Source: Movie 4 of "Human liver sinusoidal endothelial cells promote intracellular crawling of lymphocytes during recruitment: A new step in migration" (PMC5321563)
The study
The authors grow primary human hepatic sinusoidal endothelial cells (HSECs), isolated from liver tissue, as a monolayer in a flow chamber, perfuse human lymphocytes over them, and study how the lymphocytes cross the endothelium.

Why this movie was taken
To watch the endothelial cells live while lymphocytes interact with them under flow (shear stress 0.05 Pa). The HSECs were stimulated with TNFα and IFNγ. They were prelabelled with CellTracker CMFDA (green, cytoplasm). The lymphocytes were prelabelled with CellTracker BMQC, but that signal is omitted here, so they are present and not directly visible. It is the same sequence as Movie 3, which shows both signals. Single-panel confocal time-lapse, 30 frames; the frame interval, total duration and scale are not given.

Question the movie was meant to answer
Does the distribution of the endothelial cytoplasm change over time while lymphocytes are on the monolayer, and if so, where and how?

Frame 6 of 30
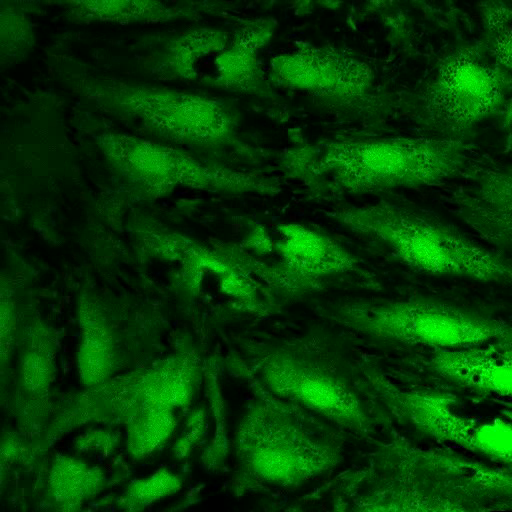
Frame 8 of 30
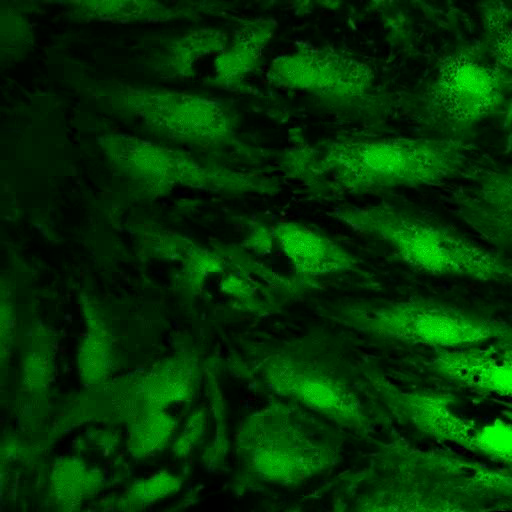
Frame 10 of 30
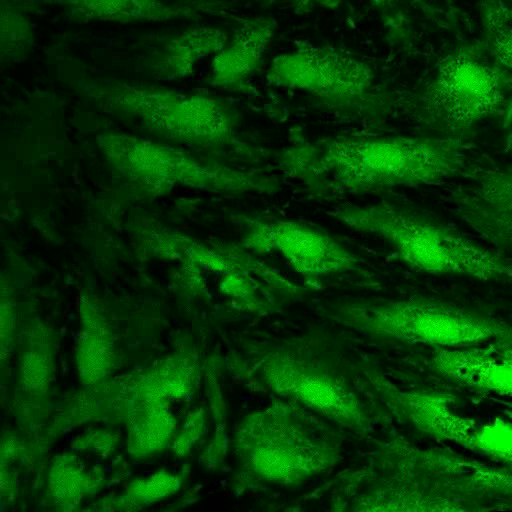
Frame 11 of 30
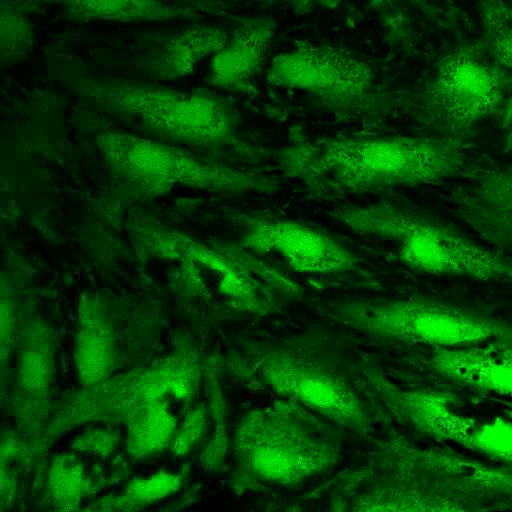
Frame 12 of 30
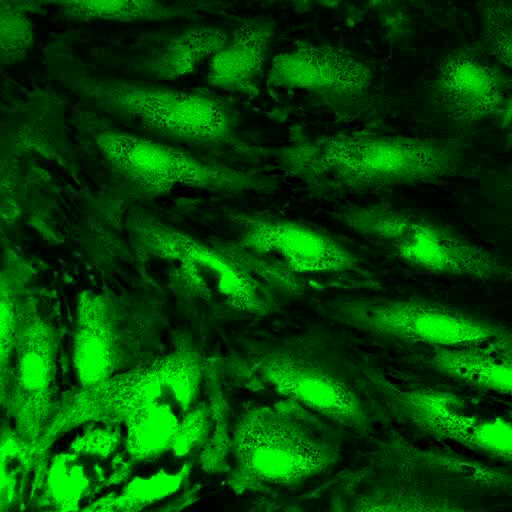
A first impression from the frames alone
Voids in several cells follow the same course: in at the arm, past the nuclear region, out toward the opposite end. Seen: the central cell is cut at the same arm twice, and both times the void then moves to the lower side of the nuclear region and stretches into a long pocket away from the arm. Each sequence takes roughly four to five frames. In the right-hand cell and the cell above the rounded bottom cell, the void also starts near the arm and travels past the nuclear region toward the other end, in the same overall direction across the field. The notes report reuse of sites; a shared order, direction and similar duration is a stronger pattern. According to the notes, Movie 3 shows that the two central-cell passages were made by different lymphocytes. Inference: the cell may provide a polarised track (nucleus as an obstacle, microtubules or actin along the long axis, a soft entry at the arm), or flow or a shared chemokine gradient may set the direction. The large lower-left body and the neighbouring cell do not follow this direction, which argues against simple drift with flow.

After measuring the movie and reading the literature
Crawling lymphocytes repeat routes around liver endothelial nuclei
Five dark gaps that cross three liver-vessel cells in a similar direction are made by only four crawling immune cells, and the field as a whole shows no shared direction, only a weak tendency of such cells to move along the vessel cells' long axes.

What cannot be tested comes first. With no nuclear stain, z-stack, cytoskeletal label or stated flow direction, the cause of the routes is open, and avoidance of the perinuclear region was not significant (p=0.11).

The voids themselves are real. Frame-normalised green at the central cell's neck falls from above 2.0 to 0.63 at frame 6, refills by frame 10 and falls again to 0.70 at frame 25, with negligible drift. Movie 5, the same field with lymphocytes in orange, shows a lymphocyte in 5 of 5 named passages, with a dark body ahead and bright uropod behind.

The five passages, in three endothelial cells, come from four lymphocytes. A cuts the central cell and then makes the second void in the right-hand cell; B makes the first there, C the second in the central cell, and D the one above the rounded cell. Durations range from 6 to 14 minutes. C retraces A for two frames, then digs into the bright body where A had gone below it, and the movie ends before C exits. In the right-hand cell A enters about 10 px from B's path but passes the top edge within 2-3 px of it. Right-hand voids and D follow cell edges.

All five passages head right, as the first reader saw. The field does not: among 15 other void-making tracks six go right, four left, five up or down (p=0.38), although all 19 together give p=0.09, so a partial bias is not excluded. C moved upward through its previous cell.

A weaker regularity holds. Per track, 21 of 26 void-making tracks lie along the local endothelial axis, and 17 of 22 without A-D (p below 0.01 at the main scale). But A-D alone are no better than spatially shifted controls (p=0.16-0.21), so this does not specifically explain their course. In the TNFα-only field voids are rare (8% against 43% of tracks), in line with the authors' Figure 2D.

My reading is that persistent crawlers in a near-parallel monolayer squeeze past thick perinuclear regions. That the nucleus steers them is inference.

Figure 6C,D already shows A and B in these cells. The nearest independent paper, PMC5810271, reports T cells under endothelium following one another along tracks set by focal adhesions and nuclei; PMC4800500 reports nuclear avoidance and axis alignment. What remains is C's reuse of one neck 19 frames later: two entries in one cell, a lead only. A polarised host track is not supported.

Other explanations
1. Intrinsic polarised endothelial track (arm in, opposite end out; microtubules or actin). For: 2 lymphocytes cut the same central neck 19 frames apart; C retraces A to within 2.4 px for two frames. Against: only 1 cell has two full neck entries; exits diverge; A carries its heading from cell to cell; the paper saw no interaction with endothelial actin, though microtubules were enriched around lymphocytes near junctions. Cytoskeleton untested here. About 10%.
2. Flow-directed movement. For: 5 of 5 passages rightward; all 19 dark tracks p=0.09. Against: other 15 dark tracks p=0.38, 12 non-dark tracks p=0.78. Flow direction not given, so a partial bias is not excluded. About 9%.
3. Leader-follower use of an opened space. For: A passes the right-cell top edge 2-3 px from B's path seven frames later; known under endothelium. Against: central neck refills in 4 frames and C comes 19 frames after A. About 9%.
4. Chemokine gradient: none built into the monolayer assay, no common heading. About 2%.
5. Artefact: rejected by lymphocyte match and normalised traces.

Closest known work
Nearest: PMC5810271 (opened): T cells under endothelium; tracks set by focal adhesions and nuclei; deformed cytoplasm recovers slowly; several cells follow the same track. Same: reused routes and refilling. Differs: under, not inside, and not IFNγ-treated liver endothelium.
PMC5321563 (source, opened): same cells, A and B shown; no route or direction analysis in passages read.
PMC4800500 (opened): T cells avoid crossing endothelial nuclei and migrate along the endothelial axis both on and under the layer. Differs: mouse T-cell blasts on aligned endothelium.
PMC8167051 (opened): neutrophils beneath endothelium steer round focal adhesions and turn often.
PMC8437435, PMC10407253, PMC9827561 (abstracts only): preferred exit sites for diapedesis, not routes within cells.
Left as new: C's reuse of one neck after full refilling (2 entries, 1 cell).

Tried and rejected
- Common heading (Rayleigh): 31 moving tracks p=0.18; 19 dark p=0.09; 15 dark without A-D p=0.38; 12 non-dark p=0.78.
- Nuclear avoidance: expected direction, p=0.11.
- Axis alignment of A-D alone: not above shifted controls, p=0.16-0.21, though rotation p=0.01-0.03.
- Artefact checks: drift, saturation, repeated frames, Movie 3/4 match.
- Limits: A-D were joined by hand from broken automatic tracks; other tracks are uncorrected and some are clusters or fragments; Movie 5 is separately contrast-scaled; thresholds differ between Movies 1 and 3, and their step tests were not repeated per track.

